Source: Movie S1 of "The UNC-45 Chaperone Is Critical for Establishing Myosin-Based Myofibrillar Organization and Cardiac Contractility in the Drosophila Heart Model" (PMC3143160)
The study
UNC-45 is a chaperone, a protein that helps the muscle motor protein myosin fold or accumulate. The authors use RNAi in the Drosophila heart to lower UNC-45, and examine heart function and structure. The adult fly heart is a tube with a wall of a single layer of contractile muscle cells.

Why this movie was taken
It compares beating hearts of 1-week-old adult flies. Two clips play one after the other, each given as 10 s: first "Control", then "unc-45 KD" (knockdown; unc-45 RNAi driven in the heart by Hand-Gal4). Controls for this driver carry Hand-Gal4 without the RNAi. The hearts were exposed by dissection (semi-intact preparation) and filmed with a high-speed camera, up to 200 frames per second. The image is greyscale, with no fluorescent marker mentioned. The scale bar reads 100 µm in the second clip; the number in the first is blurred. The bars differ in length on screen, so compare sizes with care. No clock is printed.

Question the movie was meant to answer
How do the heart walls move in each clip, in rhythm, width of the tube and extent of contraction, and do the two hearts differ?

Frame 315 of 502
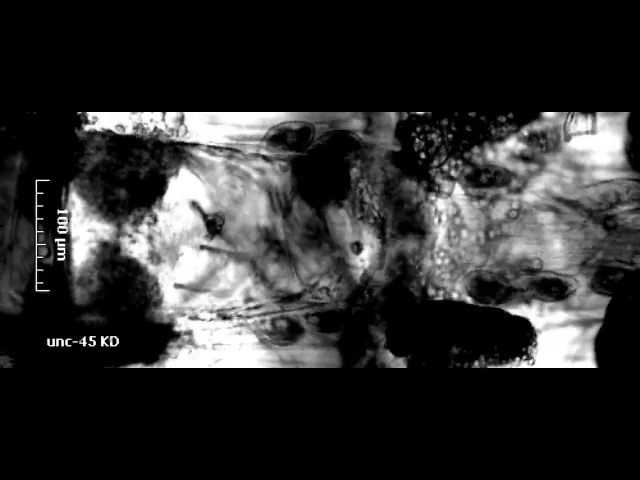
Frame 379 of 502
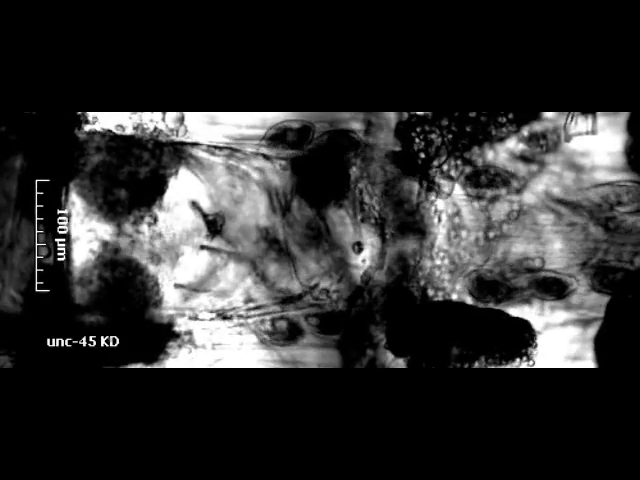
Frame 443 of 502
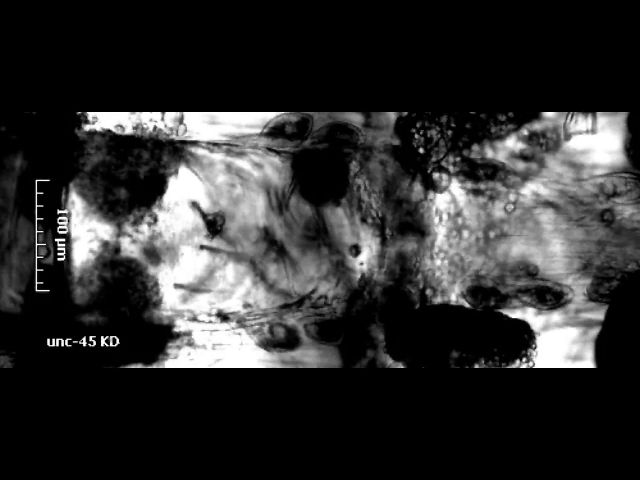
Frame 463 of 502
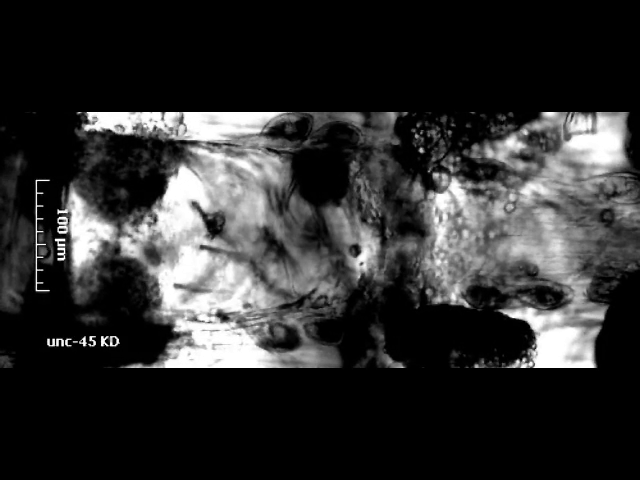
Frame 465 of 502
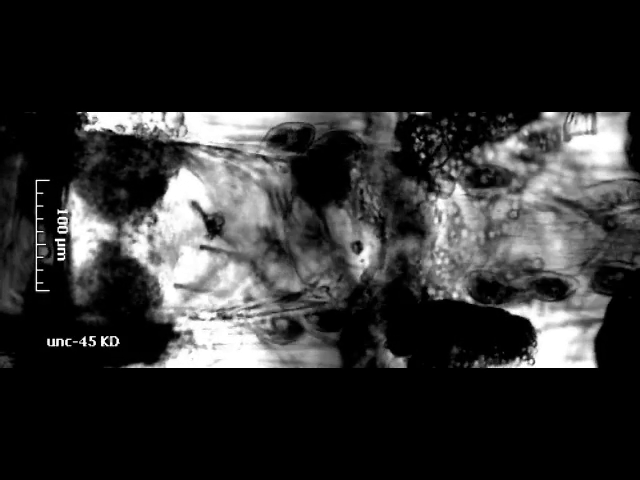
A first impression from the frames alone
Both bouts open the same way, with one region partly letting go about four frames after onset while the other holds. After each pause the wall starts inward at 314 and 464, is clearly drawn in by 315 and 465, and one region partly re-lengthens at 318 and 468 while the other stays contracted. The delay of about 0.16 s is close to the roughly 0.2 s that the control chamber stays drawn in per beat. Inference: each bout may begin with a near-normal single activation followed at once by a second one, so that one region shows the gap and the other fuses across it. A repeated start would point to an ordered event, such as re-entry or an afterdepolarisation, more than to random fibrillation. There are only two examples, and it remains to be checked whether the same region lets go both times.

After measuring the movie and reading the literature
Sick fly hearts start each burst alike
In two fly hearts lacking the myosin helper UNC-45, all five bursts of beating seen (two and three) began with the tube tightening, after which its right-hand (probably rear) part partly let go and tightened again while the left-hand part stayed mostly shut.

A fly heart depleted of UNC-45 alternates seconds of stillness with bouts of fast contraction. The first reader noticed that both bouts in Movie S1 open alike. Tracking confirms this in 2 of 2 bouts. After the pause both visible regions draw in within three frames; the right-hand region then gives back a little over a quarter of its range, is loosest four frames (0.16 s) after onset, and is tight again two frames later. The left-hand region holds or goes on shortening. It is the right region both times, on both walls, about 70 times above tracking noise. Because the onsets lie exactly 150 frames apart I tested for a looped clip; the frames differ well beyond noise and the bouts diverge.

In a second knockdown heart (Movie S4) 3 of 3 bouts open with the right letting go more than the left, then re-tightening. There the delay is about 0.3 s and the left loosens somewhat too, so the order is shared, the timing is not. Control beats are single. The pattern is not universal: one rapid run after adult-only knockdown released in all three trackable places together, 0 of 1, and the other knockdown clips have no bouts.

No test of electrical cause is possible: there is no voltage or calcium record, and 25 frames per second cannot order the regions. The best mechanical reading is that the notch is the gap between the first and second contractions of a rapid train, which the left sums across like an incomplete tetanus. Further peaks at similar spacing support it in four bouts; in the second S1 bout no beats are visible for about half a second after the notch, so the train there is assumed. In S1 both regions later relax equally; in S4 the right stays looser at every gap. That each peak is an action potential is inference, from channel-mutant fly hearts where burst peaks and wall movements matched one to one (PMC5459509). Passive sag and local dropout are less likely, not excluded.

The source paper describes pauses, prolonged beating and fibrillation; I found no onset sequence or regional comparison in the text read. Fig 1B plots this very heart, but along the left region, where the notch is absent. Fig 7D plots a stronger opening contraction that eases, without comment. Staining shows myosin loss in both regions, so it offers no ready cause for the split.

Burst firing is familiar. What is left as new is a regional split at onset in five bouts of two hearts. Full-rate two-region calcium imaging over many hearts would decide.

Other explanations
1. One long contraction with passive sag on the right (left pulls fluid or tissue). For: the left creeps inward during the S1 notch (0.87 to 0.95 in bout 1). Against: left moves <0.1 while right gives 0.2-0.3; in S4 the right falls to 0.26-0.28 with the left at >=0.71; fast right re-contraction. About 15%.
2. Local dropout or conduction block: the left gets an early activation the right misses. For: left leads at onset in both S1 bouts (50% at 314.40 v 314.62 and 464.14 v 464.58), but below one frame. Against: right re-contracts at the spacing of later peaks; a held left wall hides activations, so not excluded. About 12%.
3. Re-entry between regions. No order of activation could be resolved; neither supported nor excluded. About 4%.
4. Chance: one right-hand trough at the same delay. Against: 5 of 5 bouts, same side. But the two hearts are few and the delay differs between them. About 8%.
5. Looped clip or compression. For: onsets exactly 150 frames apart. Against: checks. About 1%.

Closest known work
PMC5459509 (passages opened; sei/hERG and KCNQ mutant fly hearts). Same: bursts of action potentials matched 1:1 with wall movements, described as the basis of fibrillatory contraction; double-peaked potentials attributed to early afterdepolarisations; abnormal contraction in a posterior (A4) chamber of older flies. Differs: channel mutants; electrodes in the conical chamber only; no two-region comparison aligned to burst onset in the passages read.
PMC3143160 (source, opened): same hearts; no regional onset sequence in the text read.
PMC3789689 and PMC7075072 (fly heart calcium-handling loss): search results only, not opened.
Left as new: only the regional split at bout onset, in 5 bouts of 2 hearts. Searches on regional or asynchronous contraction returned nothing closer in this open subset.

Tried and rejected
Looped clip at lag 150: rejected. One wall or one cell only: rejected, four windows on both walls. 0.16 s as a general delay: rejected, about 0.3 s in S4. Notch unique to onset: rejected, right-deeper gaps recur. 'Regions converge late in the bout': holds only in S1; in S4 the right is deeper at all 14 within-bout gaps, including the last ones (443: 0.56 v 0.91), so dropped as a general claim. Regional hold in adult-only knockdown: tested, absent in 0 of 1 run. Left-right onset lead as conduction order: below one frame, not relied on. Myosin staining as a ready cause of the split: Fig 3 and S2 do not show one.

